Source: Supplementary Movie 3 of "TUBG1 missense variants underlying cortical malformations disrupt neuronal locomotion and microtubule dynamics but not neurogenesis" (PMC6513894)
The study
The authors take missense variants of the γ-tubulin gene TUBG1 found in people with malformations of the cortex, and test what they do in developing mouse cortex, in cultured cells and in a knock-in mouse.

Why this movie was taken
It is the Tyr92Cys variant in a set that also has an empty vector, normal TUBG1 and the Thr331Pro variant. Mouse embryo brains were electroporated in utero at E14.5 with human TUBG1-Tyr92Cys under the neuron-specific doublecortin (DCX) promoter, plus a GFP reporter under the NeuroD promoter. Green is GFP filling electroporated neurons; it does not show TUBG1 or microtubules, and cells without GFP are not seen. At E16.5 the brains were cut into 300 µm slices, cultured about a day and filmed by confocal microscopy (25X objective; 40 to 50 planes 0.5 µm apart), every 30 min for 10 h. Single panel, 20 frames; no clock, scale bar or labels in the frames.

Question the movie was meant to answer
How do young cortical neurons expressing this variant behave over 10 h, in position, movement and shape?

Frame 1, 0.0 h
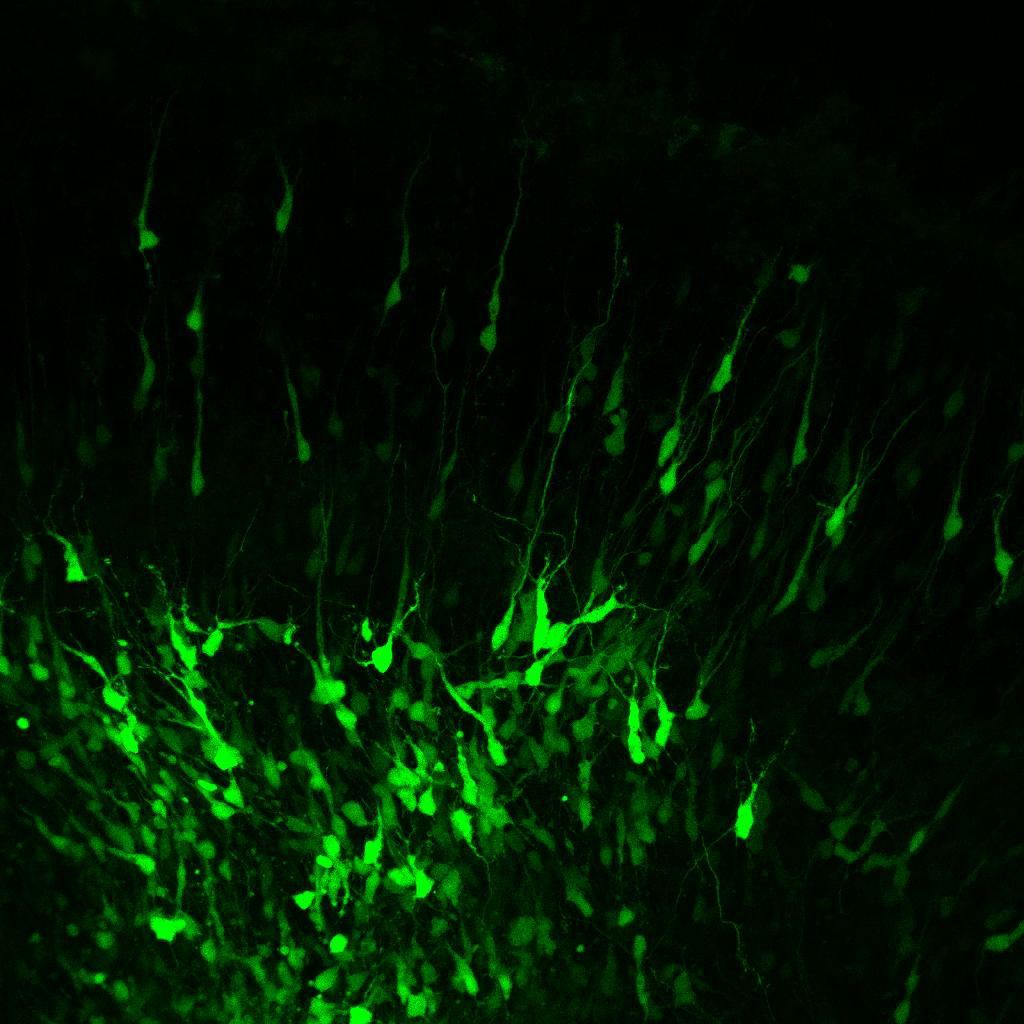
These are newborn projection neurons of the mouse cortex, made near the ventricle and travelling out toward the pia. Normally they pause as multipolar cells in the subventricular and intermediate zones, become bipolar, then climb radial glial fibres: the leading process extends, the centrosome advances into it, and microtubule motors and actomyosin bring the nucleus after it in jumps. γ-Tubulin nucleates microtubules, at the centrosome and elsewhere. Because the DCX promoter drives Tyr92Cys in neurons, the experiment tests migration largely apart from progenitor division; the neurons' own Tubg1 is still present, so any defect would suggest the variant interferes with normal function.

At the start, the neurons occupy two states. Many crowd the deep region, probably the intermediate zone, where rounded, short-branched and obliquely oriented cells mix with others already polarised. Along its outer border, several strongly GFP-filled neurons carry branched or sideways processes. Beyond it, scattered neurons in what is probably the cortical plate have slim somata and long leading processes aimed at the pia, some also with a trailing process. So Tyr92Cys does not prevent all of these neurons from polarising or leaving the deep zone. Whether they are advancing, pausing or stuck cannot be read from one frame.

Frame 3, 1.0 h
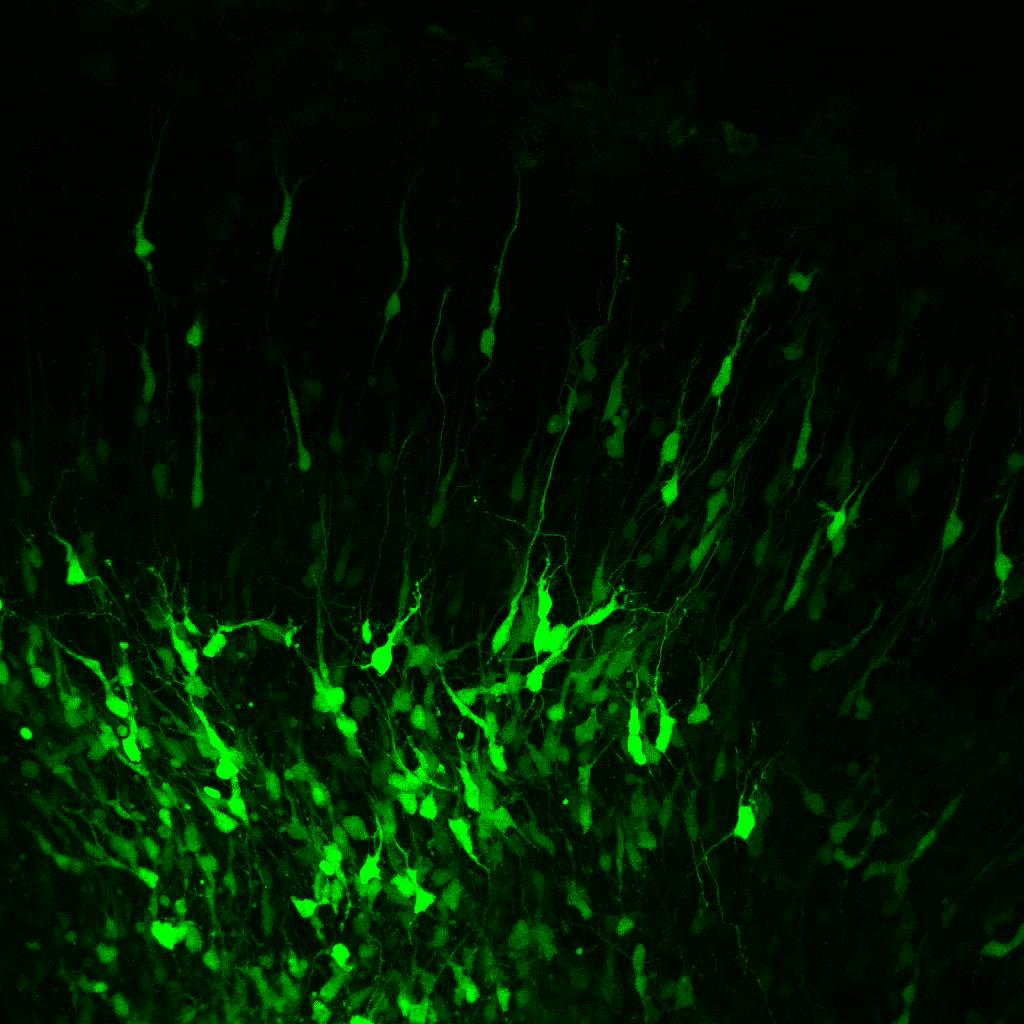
The neurons remodel their processes over this hour, but none clearly makes a net advance toward the pia. The plate, the outer border and the deep zone all shift slightly deeper together, leading processes included, so this is tissue settling or drift rather than active retreat. Most leading processes stay long and aimed at the pia, so these cells hold their polarity while the nucleus stays put. One plate neuron is an exception: its tapered pia-directed process shortens to a stub and its soma begins to round, a local loss of polarity.

Apart from the shared shift, change is mostly local: crowded deep cells adjust shape and position relative to each other, while the strongly filled border neurons keep their branched or sideways processes. Process dynamics therefore continue without productive nuclear movement, perhaps because the variant disturbs microtubule coupling between centrosome and nucleus, which GFP cannot show. Normally locomotion is saltatory, with pauses, so one hour cannot distinguish resting from stalled cells, and this panel holds no control.

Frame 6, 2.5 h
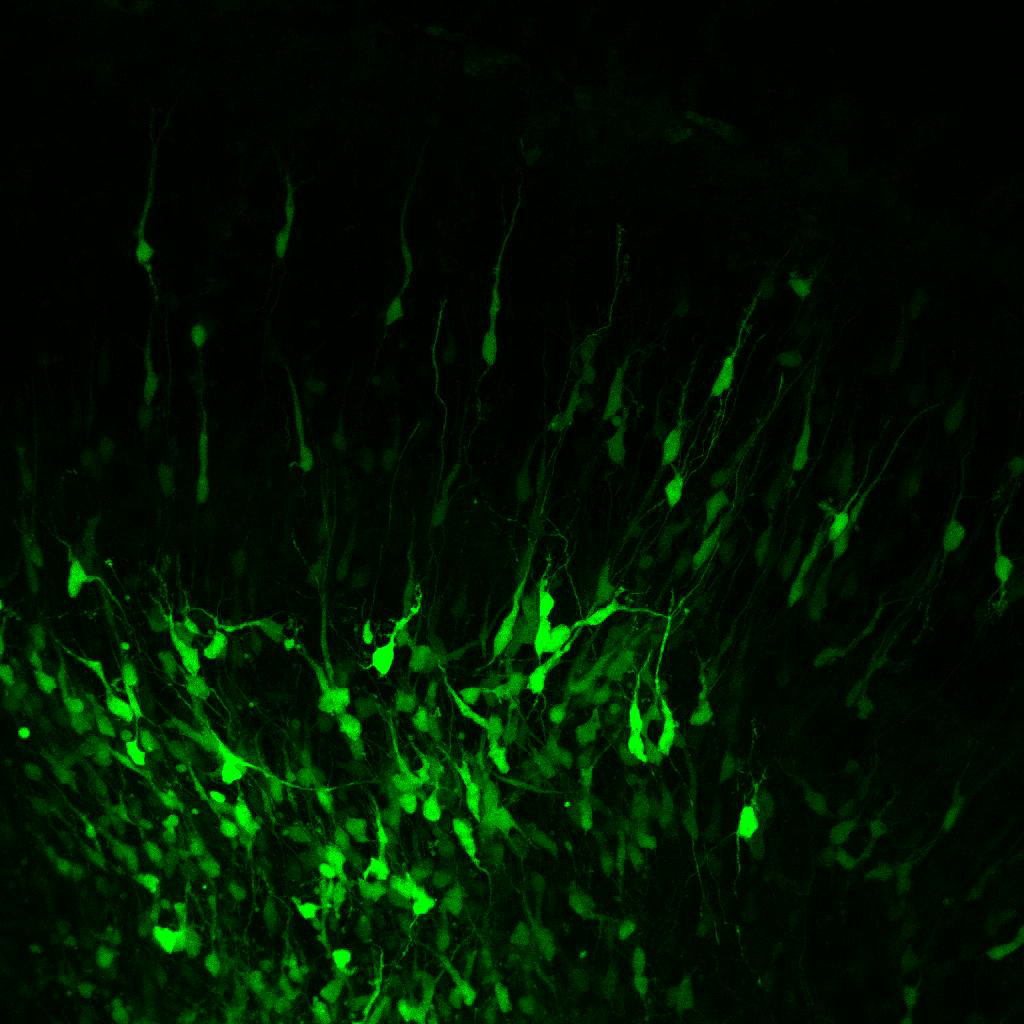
One deep-zone neuron sends out a new process while its soma stays in place: absent at 1.0 h, it is about two soma lengths long at 1.5 h and four to five by 2.5 h, running sideways and tapering among its neighbours. Its pia-directed trunk thins meanwhile. The new process is probably an axon: multipolar neurons can extend axons horizontally or toward the ventricle before becoming bipolar (PMC4231986). Such fast outgrowth means Tyr92Cys has not generally shut down microtubule-dependent growth in this cell. An isolated deep neuron also lengthens a second process on its ventricular side.

Most plate and border somata hold their places. In one plate neuron, however, the cell body stretches: GFP-filled cytoplasm moves into the leading process while the rear stays put, probably a prelude to nuclear movement, since in migrating neurons a swelling enters the leading process before the nucleus (PMC4920171). Control neurons in the intermediate zone of another slice study averaged only 5 to 7 µm per hour (PMC3904877), so this short hold cannot separate pausing from stalling.

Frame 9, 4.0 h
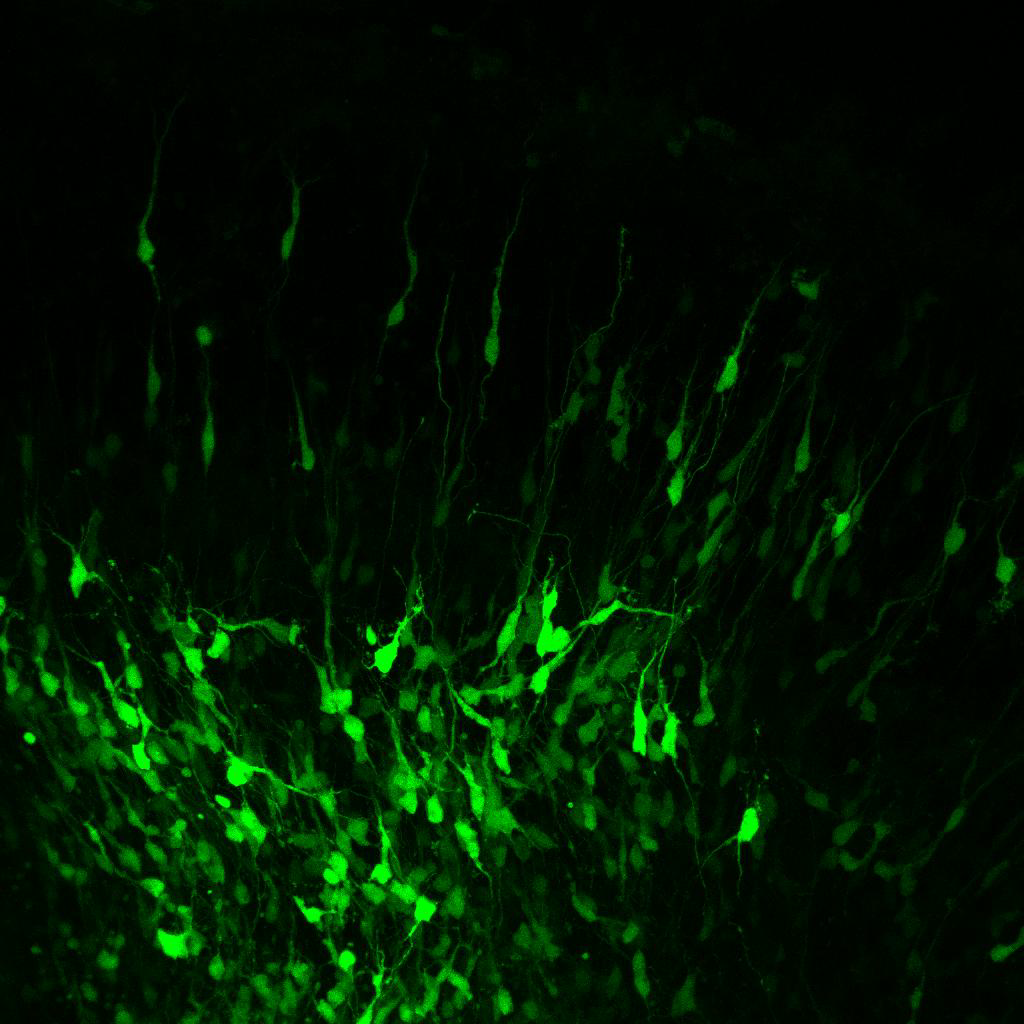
One cortical-plate neuron now moves its nucleus: its stretched body draws in its rear and becomes a compact spindle, and over the 1.5 h the soma advances about one soma length pia-ward, step by step, while its neighbours barely shift. The rounded neighbour farther along the same path stays put, so the soma appears to be drawn along an anchored process rather than carried by drift. Nuclear transport is therefore possible in at least one GFP-filled cell, whose variant dose is unknown. Most other plate and border neurons still hold position, despite active processes.

In the deep zone, the neuron that sent out the sideways process redistributes its cytoplasm: the pia-directed process thins further, the soma rounds, and the proximal sideways process thickens as its far end becomes harder to trace. That weakens my axon reading; it may be a multipolar cell switching its dominant process. The isolated deep neuron keeps its second ventricular-side process. Just outside the crowded zone, a thin process that had faded by 2.5 h regrows sideways along nearly its old course, gaining about a soma length after 3.5 h. Polarity remains labile, without net travel here.

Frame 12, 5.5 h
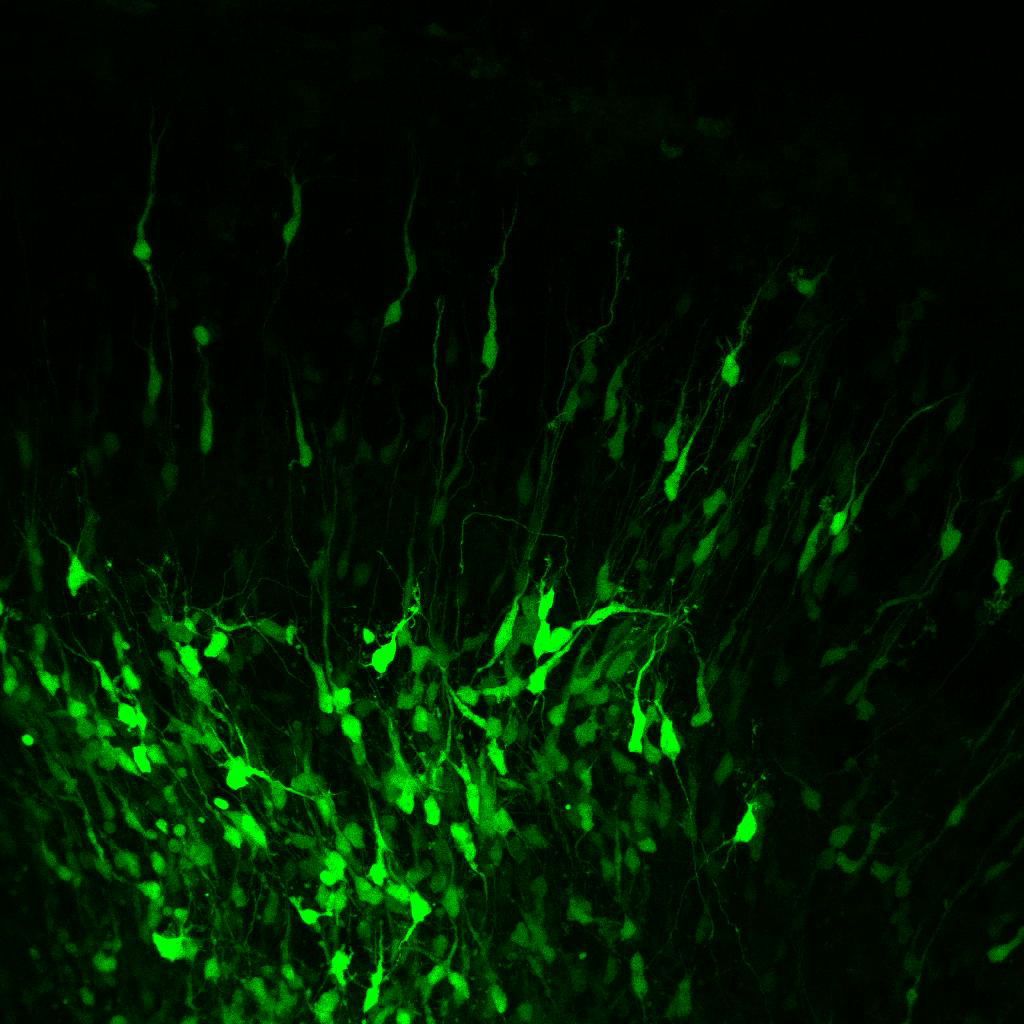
A thin axon-like process keeps growing and turns: it runs sideways just outside the crowded zone, and between 4.0 and 5.5 h its tip bends toward the ventricle and extends by roughly a soma length. This looks like growth-cone steering, though I cannot trace the process to its soma with confidence.

A second, dimmer plate neuron now moves its nucleus: its long rear contracts and its body gathers into a spindle about half a soma length nearer the pia, mostly after 4.5 h, leaving a thin trailing process. The first mover gains only a fraction more. A strongly filled plate neuron thickens its leading process ahead of a stationary soma, perhaps preparing to move. Most other plate and border somata hold position, so nuclear movement remains infrequent. Another plate neuron loses its spindle shape: its soma rounds and fine sprouts appear near the base of its leading process. The isolated deep neuron largely withdraws its second ventricular-side process.

Several smooth, round GFP-filled bodies become evident in the deep zone. They may be rounded or fragmenting cells, so local slice stress remains possible alongside a variant effect.

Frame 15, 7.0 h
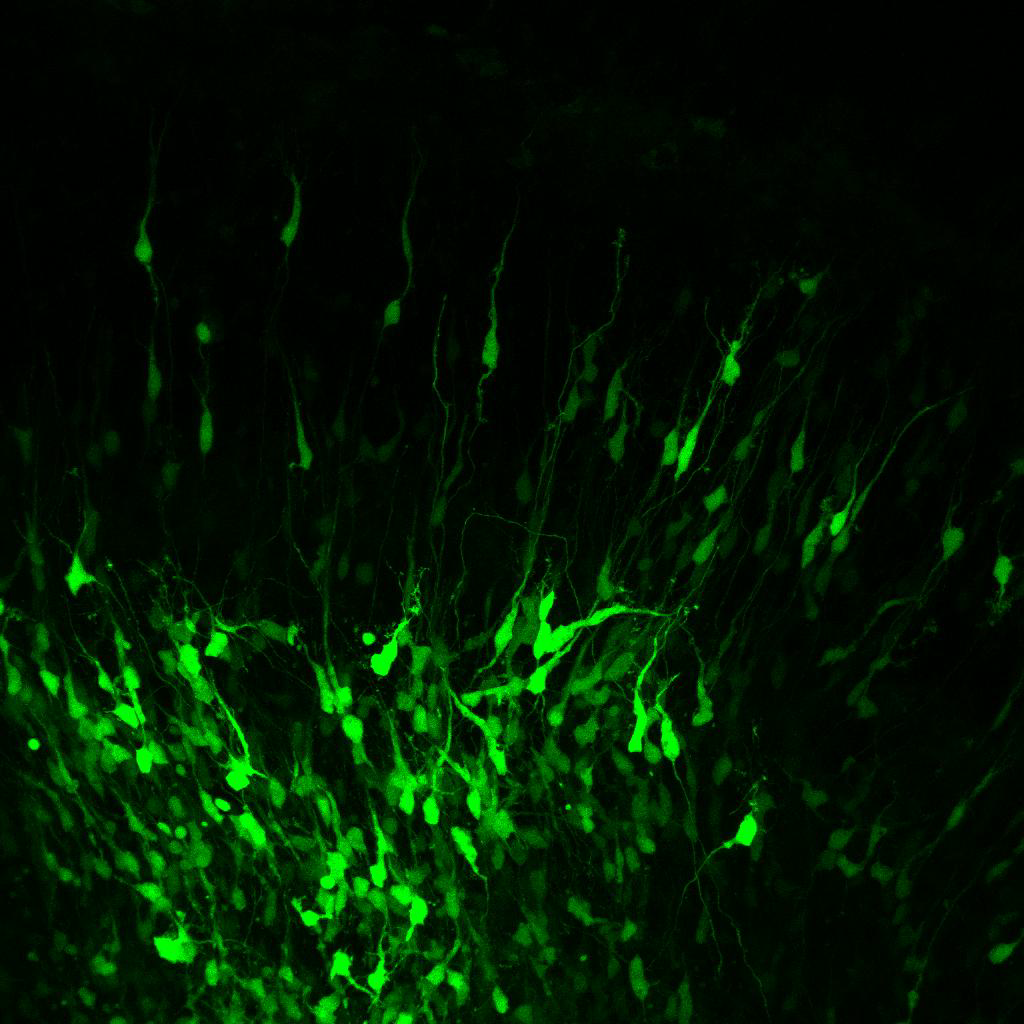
A third cortical-plate neuron now moves its nucleus: after thickening its leading process, its strongly filled soma advances about three-quarters of a soma length toward the pia, in nearly equal gains each half hour, and draws into a slender spindle. The neighbour beside it stays put, so this is translocation rather than drift; frames half an hour apart cannot show whether it is smooth or in jumps. The two earlier movers have nearly paused, and most other plate and border somata hold position. Nuclear transport is therefore infrequent rather than abolished in these GFP-filled cells.

The deep neuron that built the sideways process now withdraws nearly all of it to a short stub while its soma stays put. Its old pia-directed trunk stays thin; a new trunk beside it apparently forms from thin strands that thicken until they dominate. This further weakens my axon reading and suggests exchange between processes, probably with microtubules and cytoplasm redistributed toward the growing one.

The isolated deep neuron thickens its original, longer process on the ventricular side after withdrawing the second, so it is settling on one; that process may become a trailing process or axon.

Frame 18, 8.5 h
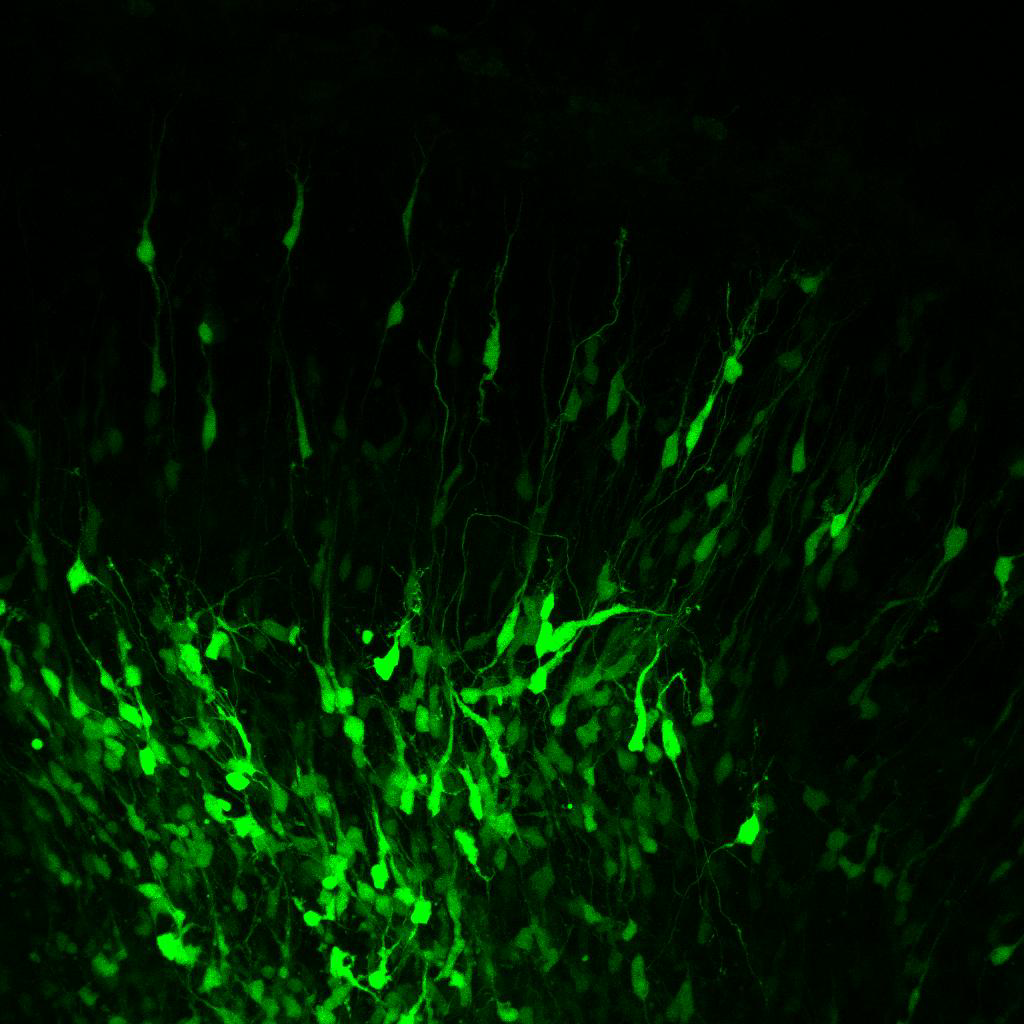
The neurons now spend most of their activity on branching rather than travel. The deep neuron that withdrew its sideways process does not settle on a single leading process: from 7.5 h its smooth pia-directed trunk sprouts fine branches, while its soma stays put. This weakens the idea that one process had won. Near the outer border, another neuron's process arches over and turns back toward the ventricle instead of extending toward the pia.

In the cortical plate, the strongly filled third mover advances about another half soma length, mostly in the first hour, and remains spindle-shaped, so this cell sustains nuclear movement for a few hours. The two earlier movers are nearly still, and most neighbours hold position. Ahead of one stationary soma, a spindle-shaped swelling runs more than a soma length pia-ward and leaves only a thin strand behind. It may be cytoplasm moving up that cell's leading process without drawing the nucleus along, or the soma of a second, dimmer neuron migrating on the same path; GFP cannot decide. The isolated deep neuron keeps its ventricular-side process without travelling.

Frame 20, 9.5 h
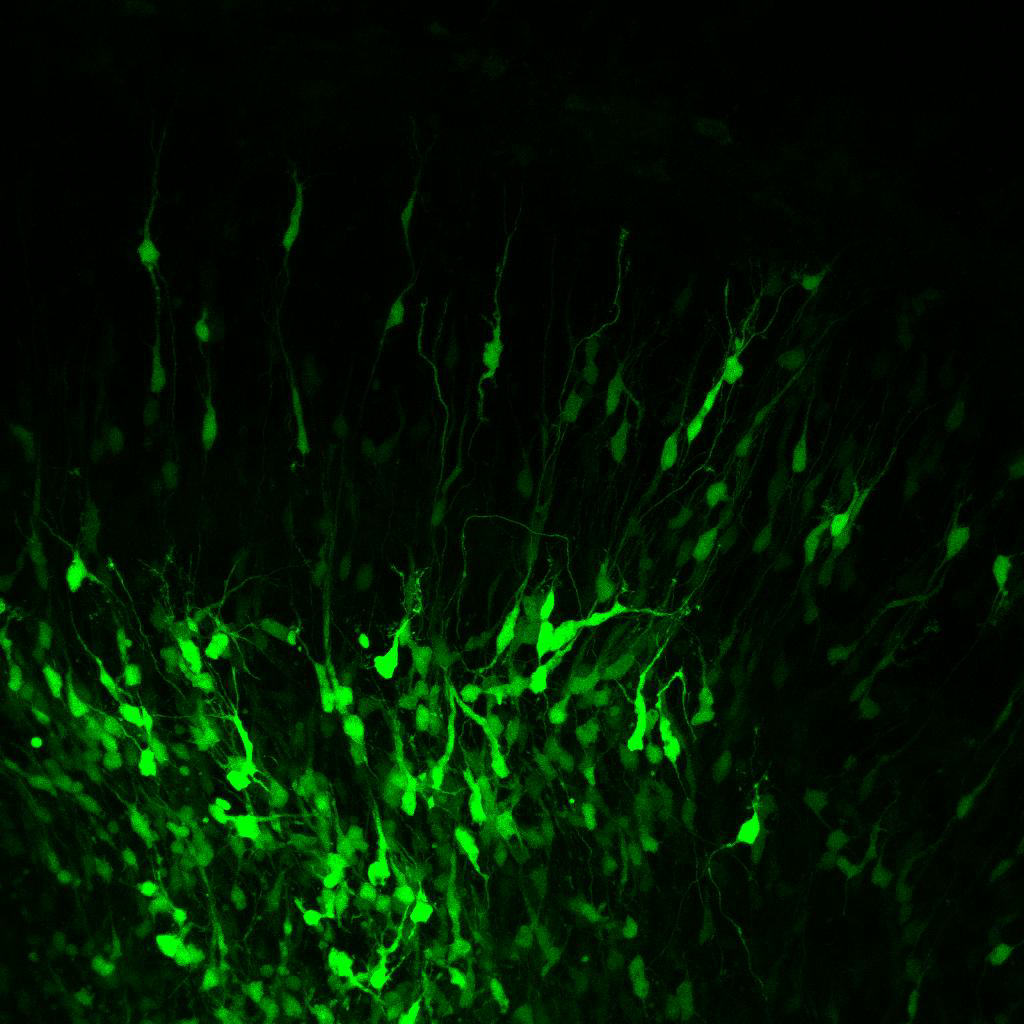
Neurons keep choosing and rejecting process directions while their nuclei largely stay put. One long pia-directed process in the plate switches branches: its longer fork fades back as a stubby sister fork extends pia-ward by about one soma length. Branch selection normally helps set a migrating neuron's path, but I cannot identify this process's soma, so whether it follows is unknown. The plate neuron that rounded early puts out a short new process toward the pia, so it has not lost the ability to polarise.

In the deep zone, a strongly filled neuron with short spikes sends out a sideways process about two soma lengths long, mostly after 9.0 h. The neuron just above it extends a thin sideways branch from its pia-directed trunk. Rapid outgrowth therefore persists late in the recording, arguing against general slice failure, and probably reflects unstable polarity.

The third mover creeps forward only a fraction of a soma length. Most plate and border somata hold position, consistent with poor process-to-nucleus coupling, though GFP does not report it. Deeper, an elongated GFP-filled profile resolves into separate rounded bodies, perhaps fragmentation or overlapping cells separating.

